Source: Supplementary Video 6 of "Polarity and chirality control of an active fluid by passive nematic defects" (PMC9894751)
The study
A cell-free system of purified proteins. Biotinylated kinesin motors are attached through streptavidin to a fluid supported lipid bilayer and, with ATP, propel short stabilised microtubules (about 2 µm). Short actin filaments (about 0.8 µm; rabbit muscle actin) are added with methylcellulose as a depletant and settle onto the bilayer. No motor drives the actin; it serves as a passive liquid-crystal (nematic) layer. The authors ask how such a passive layer and a population of self-propelled filaments interact.

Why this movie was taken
To follow both filament types from the start of actin sedimentation. Grey/white is actin (Alexa Fluor 488 phalloidin); cyan is microtubules (Alexa 647). Single merged panel, TIRF microscopy at room temperature. The clock, in minutes, starts at 00:00; methods give one image every 5 s, but the interval in this file is not stated separately. Scale bar 50 µm. The file ends with a maximum-intensity time projection, which sums up positions over time and is not a time point. The microtubule density is not stated for this movie.

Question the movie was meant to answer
How do the arrangement of the actin and the positions and paths of the microtubules change over time, if at all, and are the two related?

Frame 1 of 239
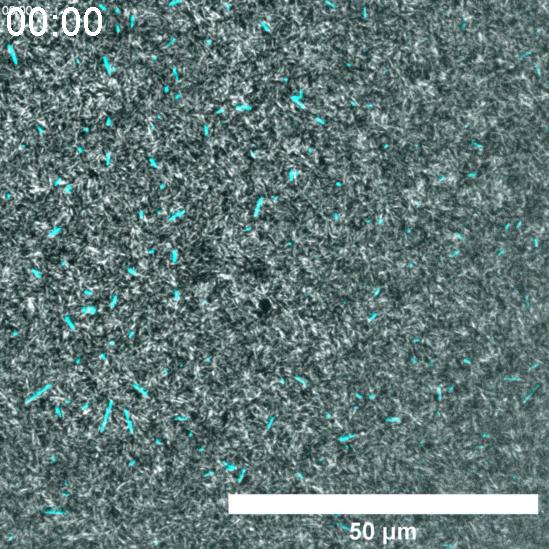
This is a two-filament system with one motor. Kinesin, tethered by streptavidin to lipids in a fluid bilayer, walks toward microtubule plus ends. Because the anchors can slip through the membrane, only part of each motor's step becomes microtubule gliding. Stabilised microtubules neither grow nor shrink, so any later change in their arrangement must come from transport, rotation, binding or loss. The actin has no myosin. Methylcellulose crowds it onto the membrane by depletion, and above a certain surface density short rods like these are expected to align side by side into a nematic, which has an axis but no head or tail. The experiment asks whether gliding microtubules reorganise this passive layer, whether its alignment steers them, or both.

At time zero actin already carpets the bilayer, yet it has no common direction: short filaments lie in tiny patches that agree over only a micron or two, so the layer is probably still dilute or has not had time to order. Roughly a hundred microtubules, mostly 1–3 µm long with a few near 5 µm, are scattered singly and point every way, with no lanes or bundles and no obvious actin alignment around them. Their motion cannot be judged from one frame.

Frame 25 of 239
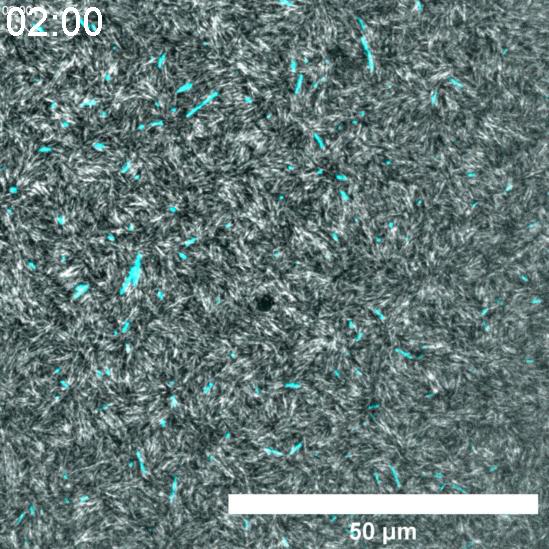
The actin is beginning to order. Its micron-sized patches are giving way to small swirling domains about 2–3 µm across, in which neighbouring filaments share an axis; beyond about 5 µm the axes are still unrelated. This is what depletion would produce if continued settling pushed short rods toward the nematic density. Coarsening appears across the layer, and places that few microtubules cross order as fast as busy ones, so crowding probably leads. The pattern is still fluid: by 02:00 the local axis bears almost no relation to the one at 00:00.

The microtubules are gliding, most of them slowly, near 0.1 µm/s, and about a quarter barely move. One roughly 7 µm long filament that entered from the left margin is among the fastest, advancing about 27 µm in 65 s (0.42 µm/s), its heading swinging by some 20° as it goes. The anchored kinesins therefore still transmit useful thrust, but unevenly, as expected if motor number and membrane slip differ between filaments. Lower down, two long microtubules travelling nearly parallel come together by 02:00, perhaps only a chance encounter. The population remains scattered in many directions, with no lanes; moving microtubules follow the local actin axis only slightly more often than chance.

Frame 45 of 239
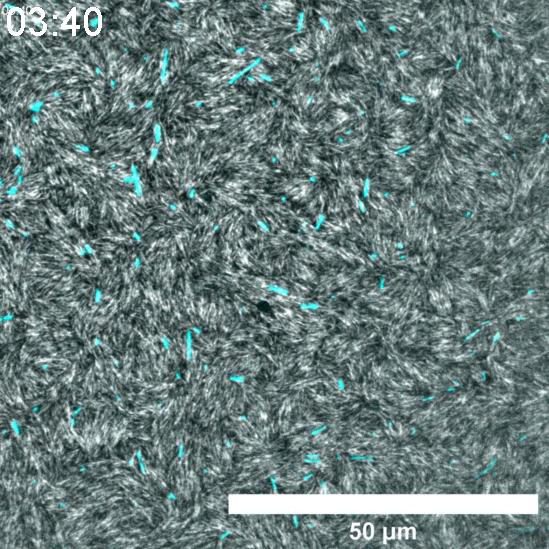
The actin is ordering further: filaments that agreed over 2–3 µm at 02:00 now join into bent and fan-like domains about 3–5 µm across, with only a few longer sweeps. The change is gradual and spans the layer, as expected if short rods pass the nematic density and neighbouring domains merge. The axes still conflict between domains.

The microtubules are starting to follow the actin. About half of the moving ones now travel within 30° of the local actin axis, against a third expected by chance, so a weak coupling exists before any lane is obvious. Shared routes also appear: several that lay together on the left at 02:00 string out nearly in file, and the leader, about 5 µm long, glides some 33 µm in 100 s (0.33 µm/s) on a nearly straight course. A shorter microtubule runs the opposite way along the same line and passes them, which fits a nematic axis without polarity. The actin beside this particular route is not clearly aligned with it, so common heading or contact between microtubules could also explain the file.

Thrust varies: a long microtubule near the top moves at only 0.1–0.15 µm/s, then almost stalls after 03:05, possibly from few or opposing motors or actin resistance.

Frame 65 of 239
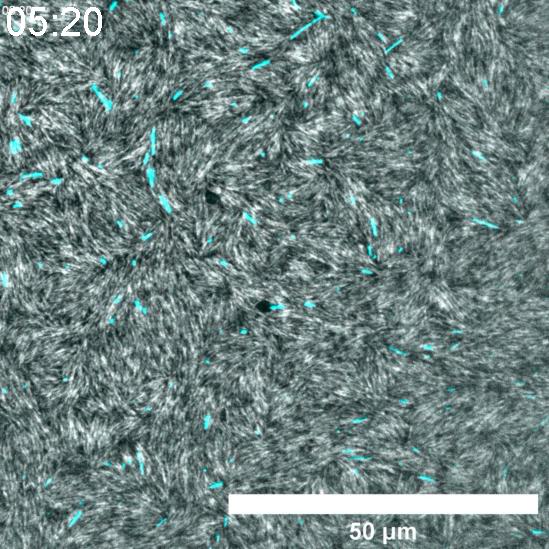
The microtubules share routes more clearly, and actin steering becomes more plausible. One microtubule about 3 µm long, first heading across the layer, swings by nearly 60° and joins a curved file, covering some 23 µm in 100 s. Ahead of it a longer one takes much the same course at about 0.3 µm/s. A third, further along, glides the same way at about 0.15 µm/s, so followers can catch up and queue. The turning filament touches no obvious neighbour, which favours a torque from the surrounding actin, although motor-driven wandering could also turn it. It is no exception: nearly two thirds of the moving microtubules now travel within 30° of the local actin axis.

The influence seems to run the other way too. After a microtubule passes, actin on its path lies closer to the microtubule's course than it did about half a minute earlier, while actin 2–3 µm to the side changes much less. Microtubules therefore probably comb the filaments they push through.

The actin keeps coarsening into broader bent domains, with sharp splay and conflicting axes between them. On the lower right its axis is more uniform, and most microtubules there lie roughly along it. The long microtubule near the top resumes at about 0.17 µm/s after 04:15, so its stall was temporary.

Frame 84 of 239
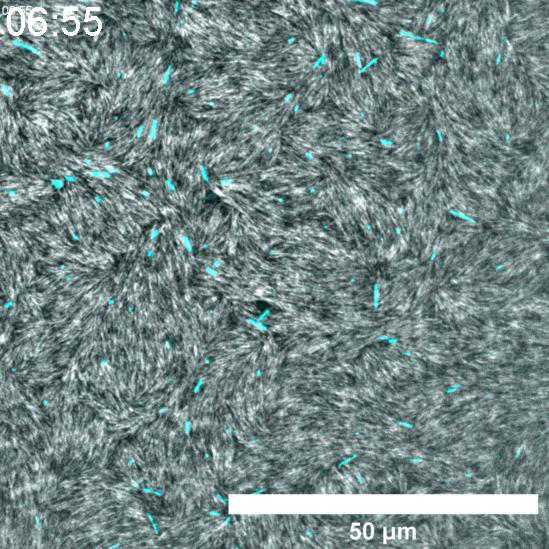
Microtubule steering is now clearer, and the first durable lanes are forming. The long microtubule near the top bends leading end first, then its body follows the arc, turning about 50° while advancing some 18 µm in 95 s. Because the tip turns before the rest, the torque acts at the front, as expected if the tip deflects along local actin; motor-driven wandering at a weakly held tip could look similar.

On the left, several microtubules gather into a narrow lane about 20 µm long, where actin has become streaky along the same line. The curved route beside it stays occupied as members move on and others arrive. Passing microtubules may be combing the actin, which then guides followers, but the order of cause is unresolved.

By contrast, a microtubule right of centre slows from about 0.3 to below 0.1 µm/s where actin axes conflict, possibly because crossing unaligned filaments costs more thrust. Elsewhere the actin domains remain mismatched.

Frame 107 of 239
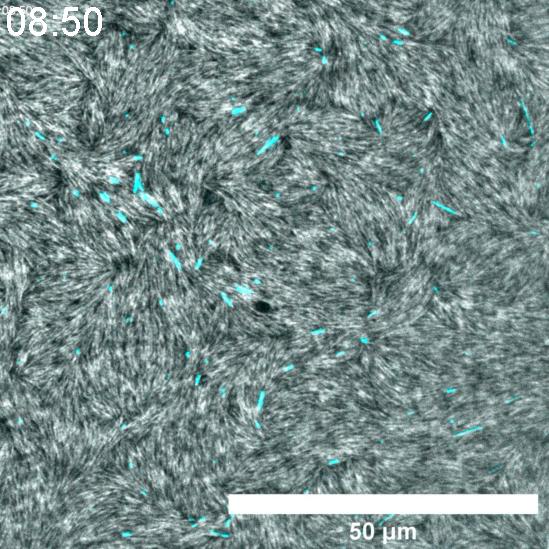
The short lane on the left has extended into a curved corridor about 40 µm long, and it carries traffic both ways. From 07:10 one microtubule glides up it at about 0.15 µm/s while others move down it in the opposite direction, turning at similar places. Sharing bends in both directions favours guidance by a lasting track with an axis but no polarity, as a nematic would give, over independent motor wandering. Aligned, brighter actin accompanies the upper lane, consistent with microtubules combing the actin as well as following it.

The corridor also congests. One microtubule entering from the side slows from about 0.2 µm/s to a near stop by 08:10 where it meets the lane, while lane members still get past. Contact, crossing actin or opposing motors could each resist it.

A second route is forming on the right. The microtubule that had slowed right of centre, where it lay across the actin, turns by about 70° where it meets another microtubule, regains about 0.4 µm/s, and then runs along the actin toward the blunt, horseshoe-shaped end of the lower-right domain. A smaller microtubule ahead of it takes the same bend. Near the upper right, a long microtubule turns about 55° over some 20 µm at 0.2 µm/s, its tip leading into a differently oriented region; another, right of centre, barely moves.

Actin domains elsewhere remain splayed and mismatched, so order is still local.

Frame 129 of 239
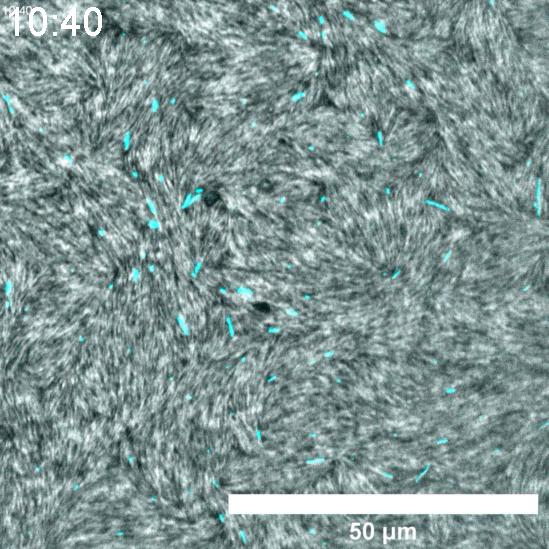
The corridor on the left is branching rather than staying a single lane, and it still carries opposing traffic. At 09:25 the microtubules in it form a nearly continuous file, but they are not a procession: one glides up it at about 0.2 µm/s and leaves past its upper end, while others pass it on the way down toward the central dark gap. By 10:05 several instead run straight down: one covers about 16 µm in 55 s (0.29 µm/s), and actin along this steeper branch is now streaky in the same direction. This fits a feedback in which microtubules comb actin and the actin guides followers, with the track still rewritable. However, the actin may have realigned first, and softer focus at 10:40 limits comparison.

Stalled microtubules may promote the split. One beside the central gap barely moves for 110 s, and another lies across the lane; microtubules crowd against it at 09:45, then disperse, so it impedes traffic only briefly.

The clearest steering is at the lower right. A 3 µm microtubule rounds the blunt head of the horseshoe-shaped actin domain, turning by well over 100° between 08:50 and 10:25 and leaving along the domain's lower edge, with the actin axis following the same bend. Smaller microtubules before and behind it go round in the same sense, so the bend belongs to the track and not to one wandering filament.

Above the corridor, a long microtubule glides at about 0.17 µm/s to a second actin gap, then slows sharply and overlaps a neighbour. A long one right of centre remains almost stationary.

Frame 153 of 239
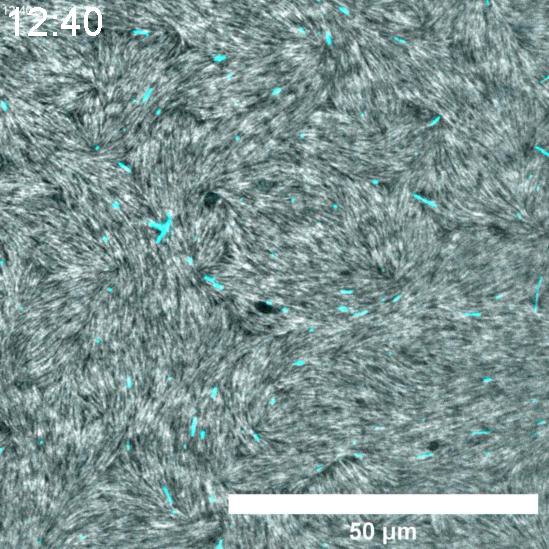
The corridor is holding its route while being jammed within it. The microtubule stalled beside the upper actin gap frees itself, creeps about 4 µm into the lane by 11:20 at 0.1 µm/s, then stops against a neighbour. They form a crossed, T-like cluster that persists to 12:40, probably because differently pointed microtubules push against each other. Smaller ones still get past.

Downstream, traffic shifts. A long microtubule runs down the steep branch at about 0.2 µm/s, and another turns progressively to follow. After 12:00, several instead file along a narrow seam of actin toward the lower gap, while others fan out beyond it. Actin around this route is now streaky along the same curve, strengthening the case for coupling, though not for which came first.

Guidance is not absolute: at the right margin a long microtubule crosses roughly transverse actin without turning, slowing from about 0.16 to 0.11 µm/s. The long one right of centre creeps only 2 µm. Actin on the lower right is broadly aligned, but sharp mismatches remain elsewhere.

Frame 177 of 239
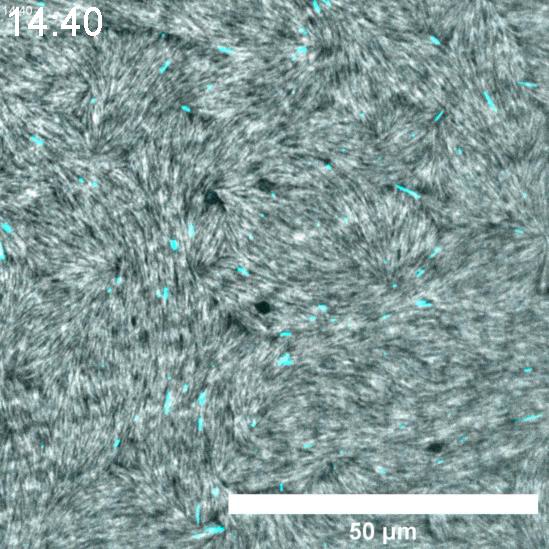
The jam clears, and its members leave down the steep branch. The crossed cluster holds to 13:00, then its members rotate and separate by 13:20. One long microtubule then runs nearly straight down the branch, covering about 16 µm from 13:40 to 14:40 (0.27 µm/s), while shorter ones take roughly the same course. The anchored kinesins therefore kept their thrust; opposing pushes probably caused the block. Traffic elsewhere is not all downward: on the neighbouring branch a short microtubule glides up and curves round toward the seam at about 0.13 µm/s, and another runs up the left margin, some 31 µm in two minutes (0.26 µm/s).

Actin along the steep branch now forms a broad, almost parallel band tens of micrometres long, flanked by two points where fans of filaments converge, resembling nematic defects. The band and traffic share an axis, and nearly nine in ten moving microtubules across the layer now travel within 30° of the local actin. This fits mutual reinforcement; the lane predates the band's present extent, but cause remains unproven.

Fewer than half of the microtubules seen at the start remain in view, so these routes are kept by a shrinking population. Beyond the lower gap, microtubules still fan along diverging actin. The long one right of centre creeps just 3 µm, so thrust or resistance remains uneven.

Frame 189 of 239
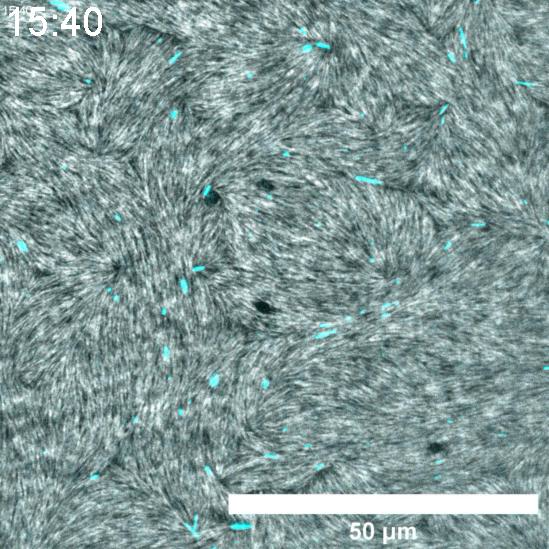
The actin's curved domains keep serving as tracks. Just below the lower gap, a microtubule splits from a slower neighbour and follows the bent actin around the horseshoe-shaped head of the lower-right domain. It covers about 19 µm in 60 s (0.32 µm/s) and turns more than 100° without apparent contact through most of the turn. It repeats the route and the sense of rotation of the microtubules that rounded this head some five minutes earlier, and the slower neighbour starts along it too. Repeated use of one tight bend strongly favours steering by actin over motor-driven wandering. Traffic round the head itself has been one-way, whereas the arc just outside it has carried microtubules in the opposite sense, so polarity can be sorted between neighbouring tracks, although numbers are small.

Elsewhere a single track is used in both directions. Along the seam right of the lower gap, one microtubule moves at about 0.1 µm/s while another approaches at 0.2 µm/s; they are side by side by 15:40. This fits a nematic that sets an axis but not a direction.

The long microtubule right of centre moves faster, advancing about 6.5 µm. A dark streak in the actin lies where it had been, suggesting that it displaces or combs filaments. Microtubules may therefore shape the layer as well as follow it.

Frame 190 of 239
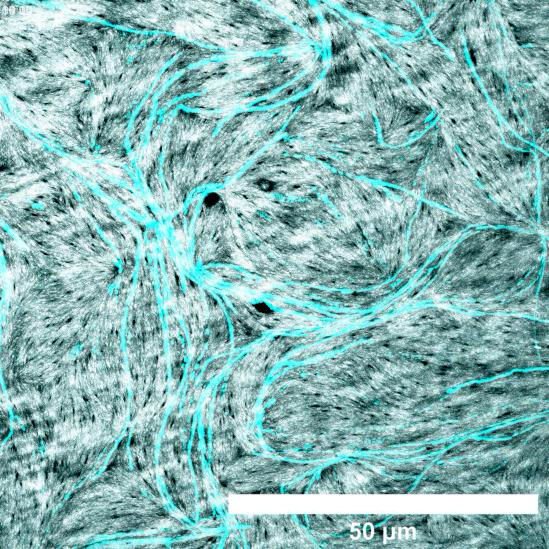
The microtubules have used a limited, branching network of routes instead of spreading evenly over the layer. This is a time projection, so the apparent jump after 15:40 adds up positions and is not a sudden growth or bundling of microtubules. Their paths funnel into a junction beside the upper gap, fan down the steep branch and gather along the seam past the lower gap. Others round the horseshoe-shaped domain, while large areas of actin between routes have few paths. Repeated use of the same bends strengthens the case for actin steering over independent wandering.

About three quarters of the path length runs within 30° of the actin axis seen in the last minutes, against a third expected by chance, and several tracks meet where actin fans converge. The scattered early paths are missing: the projected actin pattern matches the movie from about 08:15 to the end, not the whole recording. Over that period the layer was settling but not frozen; about a quarter of it turned by more than 30°, so some older paths cross the present actin. The projection cannot show direction, speed or whether traffic or actin alignment came first; mutual reinforcement remains likely but unproven.

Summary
Membrane-anchored kinesins propel stabilised microtubules through short, motorless actin filaments that methylcellulose crowds onto the bilayer. At 00:00 actin already covers the membrane but agrees in direction over only a micron or two, and microtubules point every way. Actin then coarsens steadily, to 2–3 µm domains by 02:00, 3–5 µm by 03:40 and bent domains of 10 µm or more later, equally where microtubules are few, so crowding probably drives the ordering. Microtubules glide at a typical 0.1 µm/s, the fastest near 0.4 µm/s, and a quarter to a third barely move at any time. The share of moving microtubules within 30° of the local actin axis rises from 45% at first to 63% around 05:00 and nearly 90% by 13:00–14:40 (chance 33%). By 08:50 a curved corridor about 40 µm long on the left carries traffic both ways. Between about 08:50 and 10:25 a microtubule rounds a horseshoe-shaped actin domain, turning by more than 100°, and another repeats this by 15:40. The corridor branches by 10:05, and a crossed cluster jams it from about 11:20 to 13:00. The closing projection, covering about 08:15 onward, shows a branching network of reused paths. Probably, aligned actin steers microtubules, which in turn comb the actin along their paths.

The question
Both layers changed, and they became related. Actin went from micron-scale disorder to long, bent domains (frames 1, 65, 107, 177). In the paper's Video 1, which shows actin without visible microtubules, domains coarsen at nearly the same pace, so microtubule stirring is not needed for the overall ordering. Scattered microtubules came to share curved routes along the local actin axis (frames 107, 177, 190); in the paper's Video 4, without actin, they stay spread without lanes. Turns that repeat existing actin bends (frames 84, 129, 189) favour steering by actin. Two-way use of the corridor and seam fits a nematic axis without polarity, although traffic round the horseshoe head was one-way. The reverse effect is smaller but present: early on, actin on a path aligns better with the microtubule's course 25 s after the passage than 25 s before, more than actin a few microns aside, and a dark streak follows a departing microtubule (frame 189). Whether this combing builds the lasting lanes remains unproven.

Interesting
First, paths funnel together beside actin gaps and where actin fans converge (frame 190). Defect-like splay may gather traffic, or traffic may create and hold the splay. I am moderately sure of the association only. Mapping the actin axis and defects over time, then pausing gliding by ATP removal, would test which persists.

Second, elongated microtubules lying along the actin move at a median of about 0.12 µm/s, those lying across it at about 0.07 µm/s. One slowed to 0.04 µm/s while crossing actin at right angles and regained 0.4 µm/s on turning along it (frames 84, 107). Resistance is probably lower along the actin axis, though motor number, contact or a slow, poorly bound subset could contribute; varying actin and kinesin density would tell.

Third, fewer than half of the microtubules remain at 15:40 (68 to 28 counted). Part of this is not due to actin, because the movie without actin also loses about 40% in a similar time; bleaching or detachment could explain that. Dense actin may add to the loss by lifting microtubules off their motors or out of the TIRF field, but the two movies differ in density, so I am unsure. Counting with and without actin at matched density and lower illumination would separate these.

